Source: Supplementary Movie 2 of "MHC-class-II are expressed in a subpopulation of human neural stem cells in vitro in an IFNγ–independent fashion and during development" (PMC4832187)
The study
The authors compare how immunogenic different cultured human stem cells are: neural stem cells (hNSCs) from embryonic/fetal nervous tissue, and mesenchymal stem cells from umbilical cord and paediatric fat. They examine MHC proteins and responses to immune cells.

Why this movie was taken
It is part of a co-culture assay. Post-adherent T lymphocytes (>98% pure) from the blood of a healthy, unrelated adult donor were seeded over a semi-confluent layer of hNSCs (about 5 × 10^5 lymphocytes on 5 × 10^4 hNSCs per well of a 12-well plate), in standard hNSC medium with temperature and CO2 control. The text says donor and hNSCs differed in sex. Single greyscale panel, transmitted light (looks like phase contrast), inverted microscope; no fluorescent marker is mentioned. One image every 10 s, played at 5 frames/s. The legend says 30 min, but 213 frames at 10 s would be about 35 min; whether filming began before the T cells were added is not stated. No clock or scale bar.

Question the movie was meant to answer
Do T cells and hNSCs interact in co-culture, and does the shape or behaviour of either cell type change over time?

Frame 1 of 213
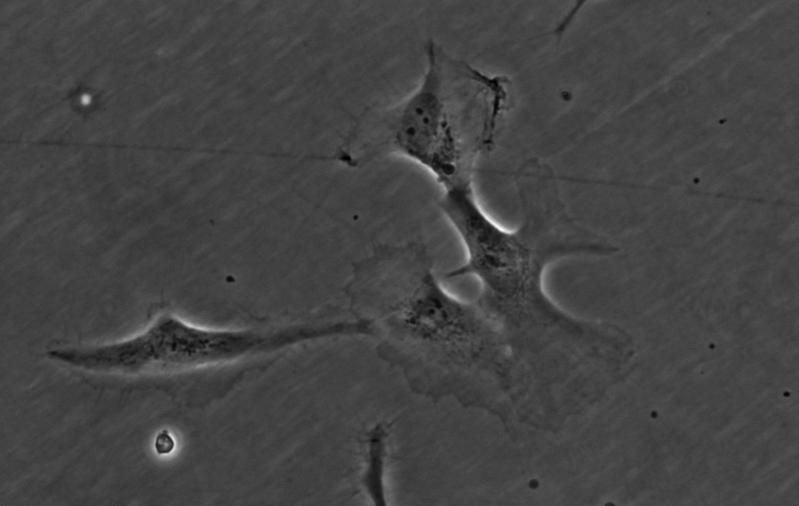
The adherent human neural stem cells (hNSCs) are well spread and at rest in shape, giving the baseline against which any effect of the T cells must be judged. Four of them form a loose chain: an elongated bipolar cell reaches a long process to a flattened neighbour, which abuts two more. Broad, thin lamellae with scalloped margins suggest actin-driven spreading, while smooth concave edges between anchored corners suggest actomyosin tension pulling against adhesions. Dark nucleoli mark the nucleus of the uppermost cell, and granules, probably mitochondria and vesicles, cluster around the cell centres.

The other partner is the allogeneic T cell. In general, T cells crawl over other cells, using receptors to sample peptide-MHC, and slow or stop where recognition and adhesion are strong enough. Because the donor is unrelated, any MHC on the hNSCs could be read as foreign; the movie tests whether contact occurs and whether either cell changes shape.

That encounter has not begun here. One small, rounded, refractile cell near the bipolar hNSC has the size of a lymphocyte but touches nothing, and could equally be a dying cell. With about ten lymphocytes seeded per hNSC, their near absence suggests that they have not yet been added or settled, or that they are unevenly distributed.

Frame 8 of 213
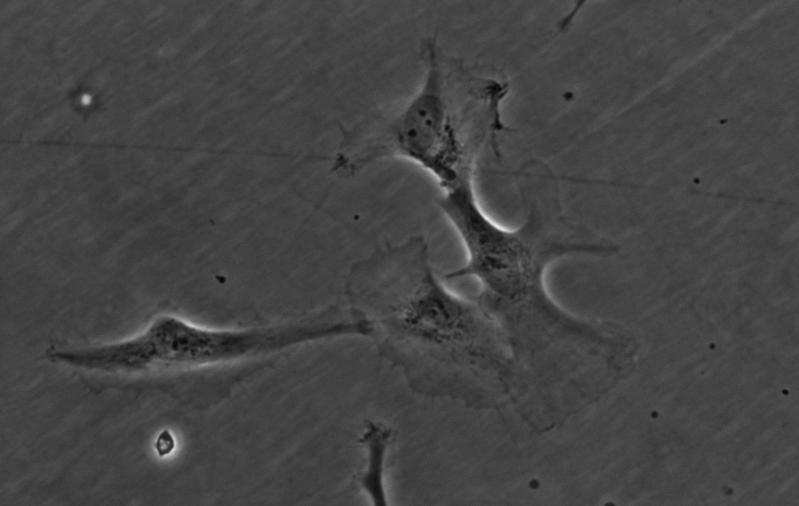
The hNSCs are remodelling their edges vigorously while holding their bodies in place. Over about 70 s, the uppermost cell's dark, folded margin breaks up and re-forms between successive 10 s images, and a thin sheet pushes out beside its opposite tip. Such speed fits membrane ruffling: branched actin (probably Rac- and Arp2/3-driven) pushes the edge out, and parts that fail to adhere fold upward and are swept back, the thicker folds appearing dark in phase contrast. The tip of the separate process below the chain also ruffles and broadens. Nuclei and the taut concave edges barely shift, so tension and adhesion persist as the edges probe. "At rest in shape" in my first note therefore holds only for the cell bodies.

The small refractile cell becomes slightly more angular without moving away, which hints at a living cell but does not identify it as a T cell. With no contact visible, this ruffling is baseline hNSC behaviour, though soluble T-cell signals cannot be excluded.

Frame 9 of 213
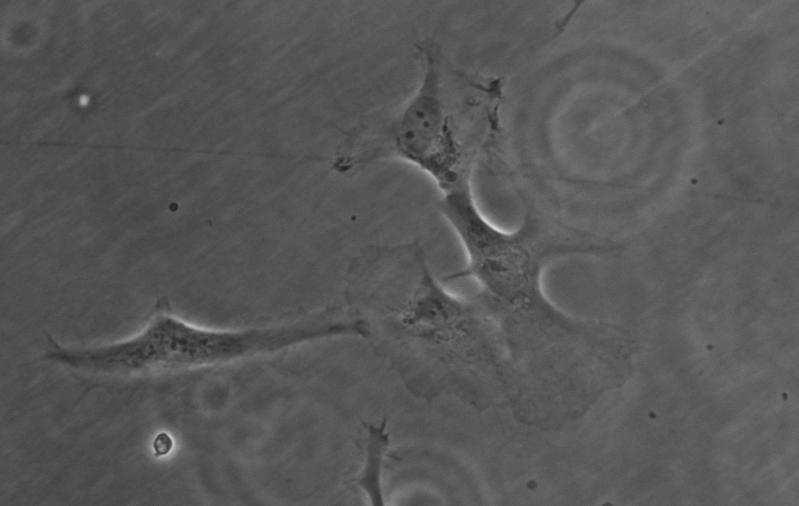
The T cells have probably just been added and are still sinking toward the hNSCs. Broad, blurred rings now overlie the culture beside the upper hNSCs and around the lower process, as suspended cells far above the focal plane would produce, although bubbles or other floating material could look similar. The whole field also brightens by almost a third in this one step and loses contrast, as a changed medium level would cause, so filming probably paused while the suspension went in. This supports the first note's idea that the lymphocytes were not yet present. The small refractile cell, still in place but rounder, therefore probably predates them and is less likely to be a donor T cell.

The hNSCs keep their bodies and most of their spread area through the addition. The lower process swaps its ruffled tip for several spikes, and the bipolar cell has a new spike at its peak, probably filopodia or retraction fibres left as ruffles withdrew. The scalloped lamella beneath the bipolar cell is still there behind the haze, so no general retraction has begun. The length of the pause is unknown, and fluid disturbance could explain the edge changes. No T-cell contact is visible.

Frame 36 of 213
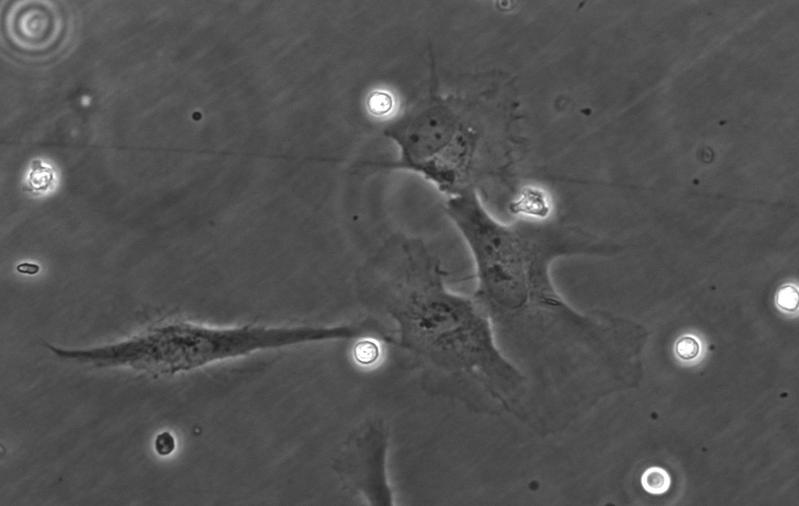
The T cells have now arrived, and one has already landed on an hNSC. Over about 4.5 min small, refractile cells settle, supporting the view that the earlier rings were suspended cells. The first to settle brushes the tip of the lower hNSC process, then moves steadily to the tip of the bipolar hNSC's long process, probably carried by fluid. About 2.5 min in, another comes down directly on the body of the central hNSC, is irregular within 10 s, and moves off it to the concave edge within about a minute, changing its protrusions throughout. That suggests active actin-driven crawling and is the first clear T cell-hNSC contact, but it does not arrest the T cell. Its shape need not reflect hNSC recognition, because another irregular cell lies far from any hNSC. A third, rounded cell settles across the side extension of the uppermost hNSC to rest beside it.

The hNSCs keep reshaping. The bipolar cell gradually loses its peak and lower lamella, becoming a smoother spindle before any settled T cell reaches it, so released adhesions and relaxing edge tension are sufficient explanations. The uppermost cell withdraws its side extension and top spike, leaving thin fibres, and the lower process spreads into a paler, broader end. The central cell, though landed on, shows no sudden contraction, so T-cell contact cannot yet be credited with these changes.

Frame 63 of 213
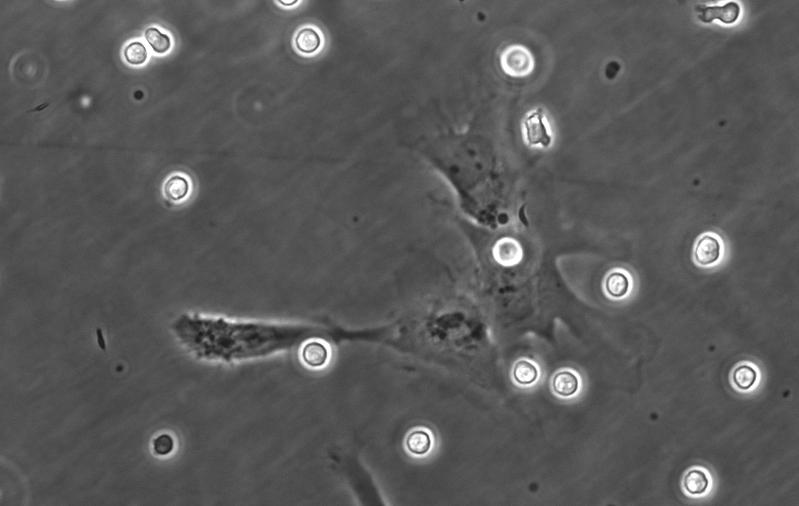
The bipolar hNSC pulls in its rear and shifts its body toward its neighbours while a T cell leans on its process. Its tail shortens gradually, snaps in between about 90 and 130 s, then slows, leaving a blunt club joined to the next cell by a thin process. That burst suggests rear adhesions failing under actomyosin tension. The chain's nuclei also move while fixed marks on the dish do not, so my earlier view of anchored bodies no longer holds. Gaps open between the thin lamellae of the lower cells, probably by local retraction.

One T cell stays in contact with the bipolar hNSC for the whole interval. It slides about two and a half cell diameters along the process toward the body, whereas free cells drift obliquely past, so the process at least blocks and guides it; adhesion is unproven. Other contact is brief: most round cells drift together, and the one beside the uppermost hNSC floats away. The irregular cell keeps crawling, while another rounds up far from any hNSC, so T-cell shape changes do not require contact. The tail collapses at the end opposite this T cell, and the body had begun to change shape before it arrived, so local contact at the tail is not the trigger. A signal passed through the touched process cannot be excluded.

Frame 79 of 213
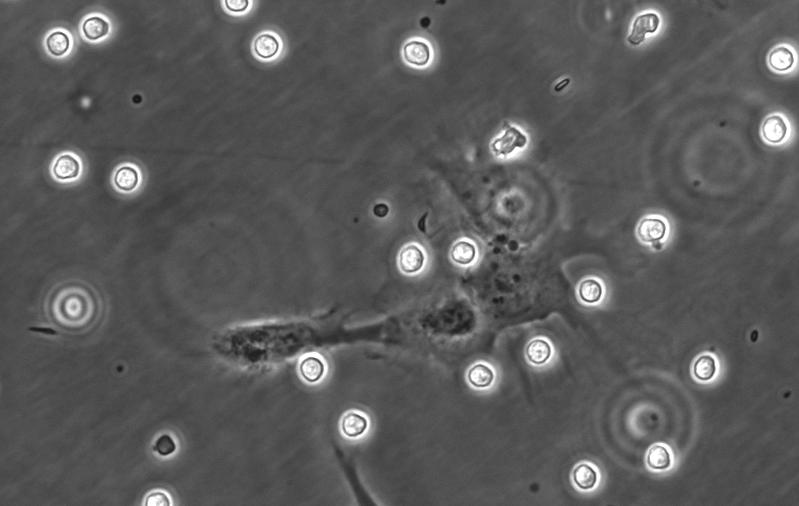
The hNSC chain is compacting while T cells begin to linger beside it. Over about 160 s, the bipolar cell's rear advances and its connecting process thickens, while the uppermost cell's body and granules move toward the central cell. The central cell withdraws its lower lamella into a sharper concave edge, trailing fine retraction fibres, and its body darkens, probably as it thickens. Actomyosin contraction with local release of adhesions would explain this. T cells lie near that edge, but the gaps were already opening, so they need not be the cause.

The T cell against the bipolar hNSC stays almost in place, whereas a free cell nearby drifts more than two cell diameters. That revises my earlier view that it followed the drift: weak adhesion or blockage by the hNSC body now fits better. Another pair touches, then separates within about a minute, showing no lasting T cell–T cell attachment. The irregular cell reaches the uppermost hNSC's margin, still changing shape, consistent with crawling. More T cells settle at the junction below; recognition remains unproven.

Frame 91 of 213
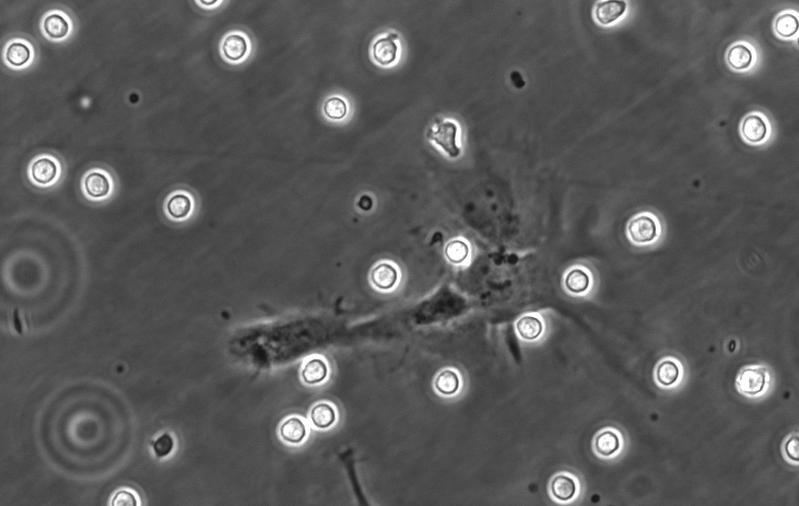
A few T cells now hold their place at hNSC margins while free neighbours keep drifting, stronger evidence for weak adhesion. The one against the bipolar hNSC barely moves in 120 s. Another, between the uppermost and central hNSCs, first shifts slightly against the drift, then edges back. Because the drift runs away from that hNSC, my earlier alternative of blockage cannot explain this cell. Both stay round, so neither shows the flattening expected of a broad immune synapse. A third reaches the central cell's concave edge.

The irregular T cell passes the uppermost hNSC without stopping, outpacing most drifting neighbours while reshaping continuously. That suggests crawling and only a brief encounter.

The hNSC chain keeps compacting, but more slowly at the bipolar cell's rear. Dark vesicles move steadily toward the central cell, whose body becomes angular, while the connecting process thins again, together suggesting tension along the chain. Below the concave edge, a retraction fibre condenses into a short dark spike. These changes continue an earlier trend, so T-cell contact need not drive them.

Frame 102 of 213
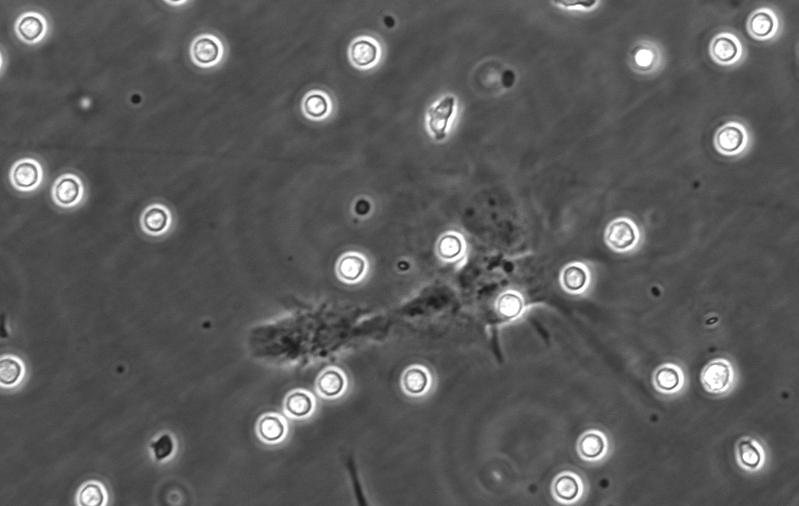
The hNSC chain keeps contracting while one T cell climbs onto it. Over about 110 s, the T cell at the central hNSC's concave edge moves steadily inward until it overlies the margin. Its path differs enough from the drift to suggest adhesion and crawling, or being carried as that edge contracts; fine spikes left below the edge, probably retraction fibres, favour some edge withdrawal. It stays round, with no spreading to indicate a mature synapse.

Two T cells flanking the central hNSC hardly move while free neighbours drift on. Yet another stays put with no visible hNSC beside it, so holding position alone may reflect attachment to the dish, tempering my earlier evidence for hNSC adhesion. The T cell beneath the bipolar hNSC shifts against the drift, then slips slightly away, suggesting a weak hold.

The bipolar hNSC advances slowly; in the last 20 s its margin turns bristly and its process thickens, consistent with cortical ruffling as contraction gathers excess membrane.

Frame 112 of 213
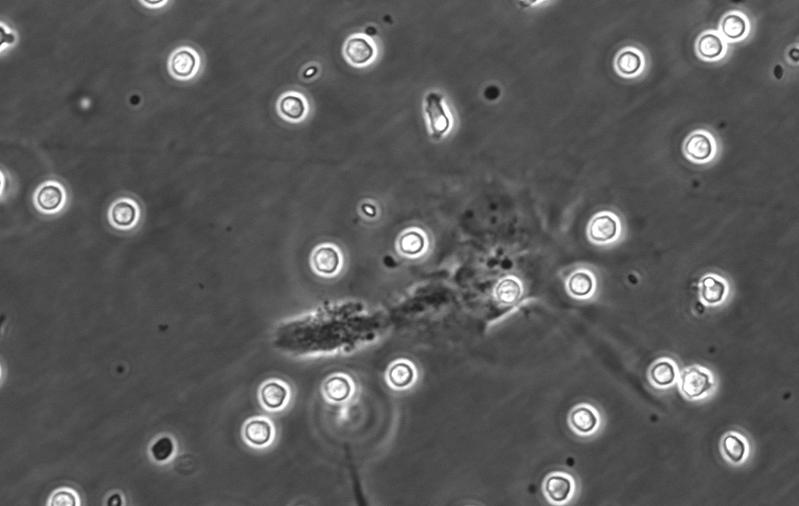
The bipolar hNSC is rounding up into a compact spindle as its contraction continues. Its rear advances, its bristles disappear mainly between about 30 and 70 s, and round dark beads, either vesicles or small blebs, crowd its surface. By the end its lower margin is smooth and bright-edged, fitting a thicker body with a tightening actomyosin cortex. Midway a T cell touches that margin and separates within about 20 s. It is the same T cell that had leaned on this hNSC's process and body for most of its contraction, so although the bristles and beads precede this brief touch, they do not precede T-cell contact; what the longer contact contributed is open.

T-cell attachment proves reversible: the cell between the uppermost and central hNSCs lets go and moves off with the drift, so its earlier hold was only temporary. The T cell on the central hNSC instead moves farther inward, across the drift, while the edge beneath it straightens and its spikes are drawn in. This favours adhesion, with crawling or carriage by the hNSC still possible, but the T cell remains round. The irregular T cell keeps reshaping almost in place, away from any visible hNSC contact.

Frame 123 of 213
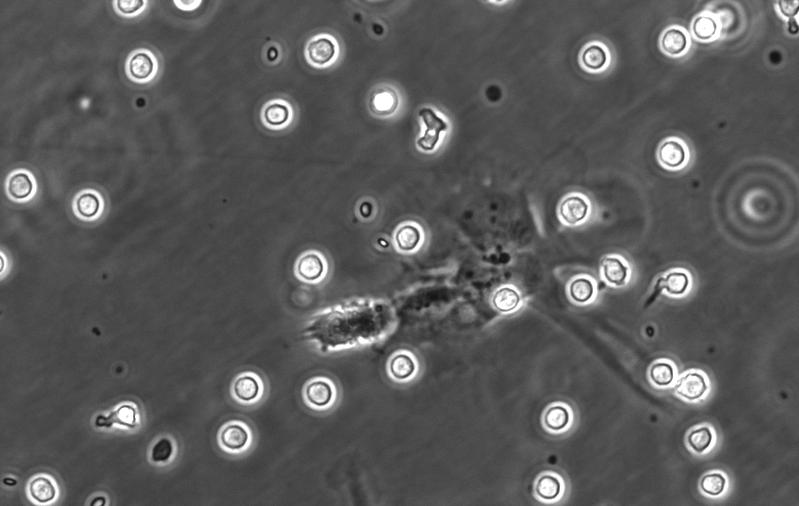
The bipolar hNSC is now in late contraction. Its rear pulls in steadily, drawing out a few fine retraction fibres where adhesions still hold. A bright rim develops around the whole body, as expected of a cell thickening under a contracting cortex. The T cell that earlier leaned on this hNSC is now clear of it and no other touches the withdrawing rear, so contraction continues without present contact, though earlier contact may have contributed. The uppermost hNSC's side margin gathers into a sharper fold, consistent with lamellar withdrawal.

T cells add contacts without clear engagement. The one on the central hNSC slips slightly back toward the edge, ending its inward trend. Two beside the cell chain and a touching pair by the process leading away from the central cell hold against the drift, while a new arrival lands against one of these held cells.

Two T cells polarise away from visible hNSC contact: one extends a long, bending projection within about 20 s, and another is irregular soon after landing. This strengthens the view that T-cell shape change can occur without hNSC contact; whether each projection is a leading pseudopod or a trailing uropod is unclear.

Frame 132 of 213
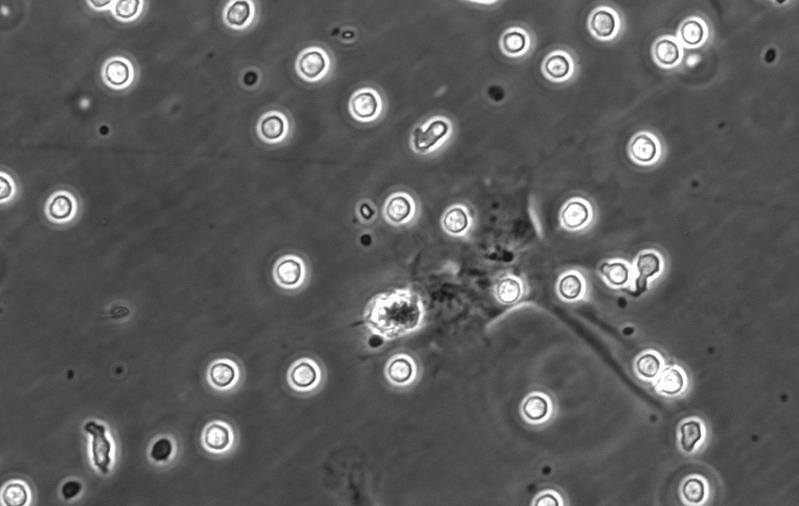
The bipolar hNSC collapses into a ball against its neighbour. Its rear withdraws fastest over the last 30 to 50 s, leaving one or two short retraction fibres, and the bright, knobbly rim suggests surface blebs as a contracting cortex squeezes a detaching cell. Mitotic rounding, early death, handling stress or a soluble Rho-activating signal could also do this; in human neural progenitors, serum-type lysophospholipids cause transient ROCK-dependent rounding (PMC2621239). No T cell touches it in this last phase, so present contact is not needed to finish the collapse, but the earlier contact means the whole contraction was not contact-free.

The central hNSC's lower edge tightens into a smooth bright arc, as expected under tension between two anchors. The T cell above it resumes a small inward shift, still round. A new T cell sinks across the uppermost hNSC and, after settling, keeps drifting: meeting an hNSC does not by itself cause arrest.

Among T cells, one resting pair separates, and the cell with the long projection joins one member. Another pulls in its projection, rounds up, then elongates while moving across the drift, far from any visible hNSC, supporting active, contact-independent crawling.

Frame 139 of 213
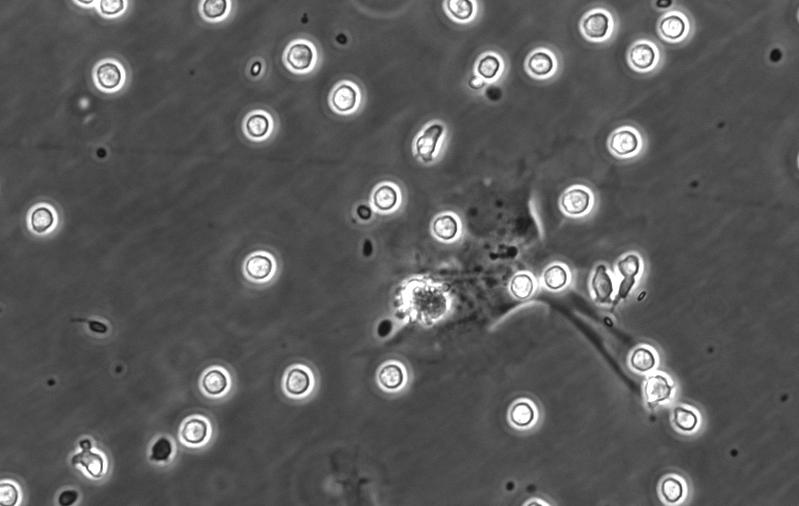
The rounded bipolar hNSC is still being hauled in, so its collapse was not yet complete. Its body slides steadily about half a diameter onto its neighbour, trailing a short tether, while bright knobs crowd and change around its rim. This strengthens the case for blebbing from a contracting cortex, though mitotic and dying cells can both do this. No T cell touches it.

The T cell long held beside the central hNSC suddenly hops more than one diameter within 10 s, nearly ten times the median drift step, and stops against the T cell over the central hNSC. Activated human T cells average about 5 µm/min on ICAM-1, in bursts (PMC3428288), so this hop looks fast for crawling; release of a stretched attachment is a guess that fits. The two then edge back against the drift, first together, while the hNSC's lower arc and granules barely move, favouring adhesion with slow crawling over carriage by the hNSC. Both remain round.

Along the central cell's process, one T cell loses its smooth outline, becoming angular and spiky as a third joins its pair. Contact with the process may contribute, but so may T cell-T cell contact. Beside the process, two neighbouring T cells elongate side by side, and others reshape far from any hNSC, so polarisation remains no proof of recognition.

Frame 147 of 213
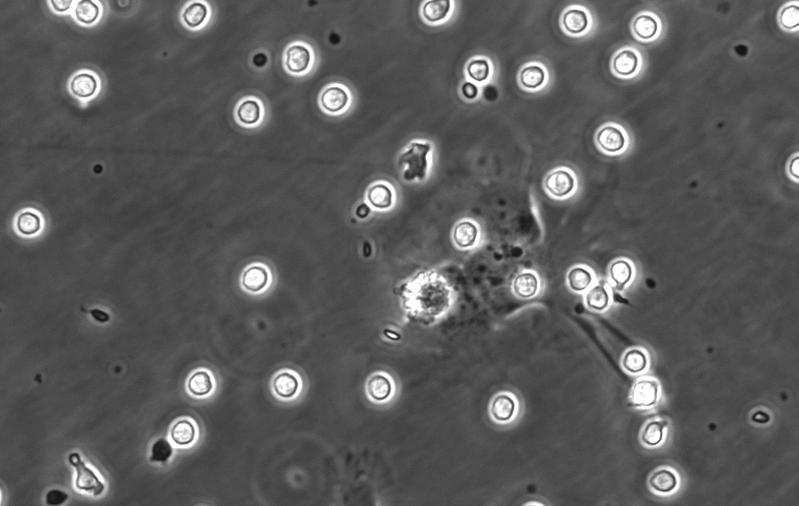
T cells are now moving independently of the drift on and beside the hNSCs, strengthening the case for active crawling. The round T cell that had hopped to the central hNSC's lower arc leaves its partner, crosses back against the drift and reaches the two elongated T cells, close to where it had been held before; the pairing was transient, and its return to one place fits a local adhesion site or tether. Another round cell advances steadily over the uppermost and central hNSCs, also against the drift, by about one diameter before slowing. The hNSC bodies barely shift, so carriage is unlikely. Neither cell flattens as a broad synapse might require.

Polarisation is reversible. One elongated T cell rounds up over about 70 s, and its neighbour's long tail narrows, probably a uropod withdrawing. At the process, the angular T cell becomes boxier while the one below it polarises, but hNSC and T-cell contact cannot be separated as causes.

The rounded bipolar hNSC nearly stops advancing but keeps its knobbly, bleb-like rim. The central cell's process fades at its root, suggesting thinning under tension, possibly detachment.

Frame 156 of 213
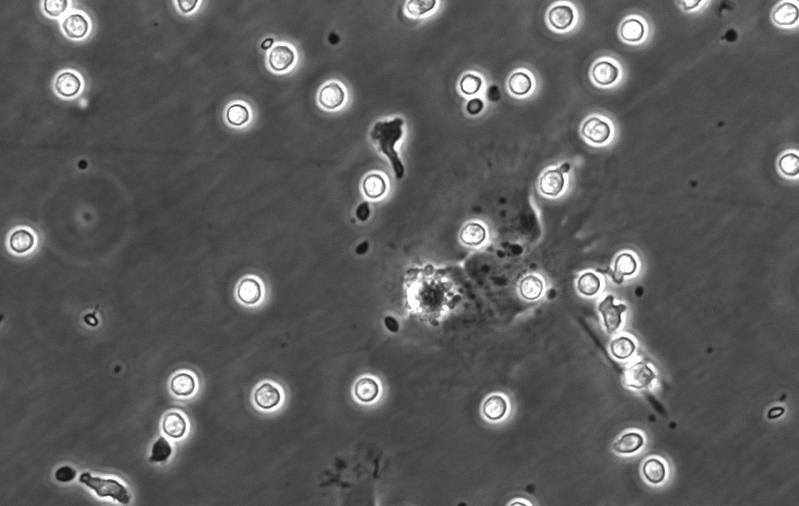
The central hNSC loses its tensed lower edge. Its bright arc fades and shortens inward, mainly after the first 20 s, as expected if the anchor near the process root gave way and actomyosin pulled the margin in. This favours detachment over thinning alone at the root, though the process remains in place. The T cell above shifts only slightly, so that retraction does not carry it.

Larger, more distinct blebs ring the rounded bipolar hNSC, which stays put. Detachment stress or early death could explain them; no T cell touches it.

T cells polarise more widely. The irregular T cell that earlier landed on the central hNSC and passed the uppermost one now loses its bright halo and turns dark as it flattens onto the dish, stretches out a narrow tail, probably a uropod, and crawls away from the hNSCs behind a broad ruffled front. Its motility outlasts hNSC contact, but since it had touched hNSCs it is not a contact-naive cell. At the uppermost hNSC's margin, a round T cell grows a small knob over the last 30 s. Two T cells on the process creep toward the central body, while the reshaping one above reaches toward them. Another polarised cell crawls far from any hNSC, so recognition remains unproven.

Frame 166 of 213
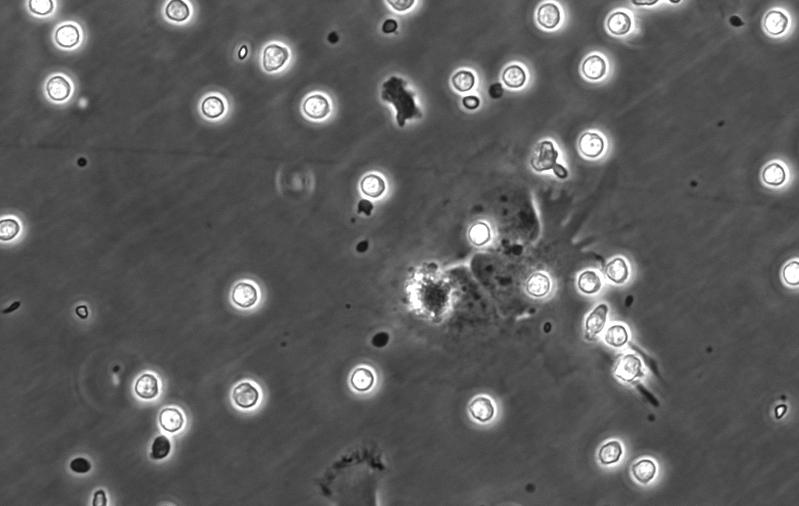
The T cell at the uppermost hNSC's margin polarises and leaves. Its knob broadens over 20–30 s, the body flattens, and a new tail forms toward the hNSC as the cell advances roughly one diameter away, against its nearest neighbour's motion. The knob was therefore probably an early pseudopod and the tail a uropod: contact ends in crawling, not lasting arrest. The dark, ruffled T cell likewise retracts its tail and crawls farther from the hNSCs. At the process, the angular cell becomes a spindle; the advance of the two below resembles the general drift, so my earlier "creep" need not be active.

The central hNSC's process loses its visible root after about 30 s, while a strand appears on the other side of the T cells, supporting detachment or slippage. The rounded hNSC keeps blebbing in place. Yet the lower hNSC process gathers dark ruffles into an arc, so edge remodelling continues with no T cell touching it.

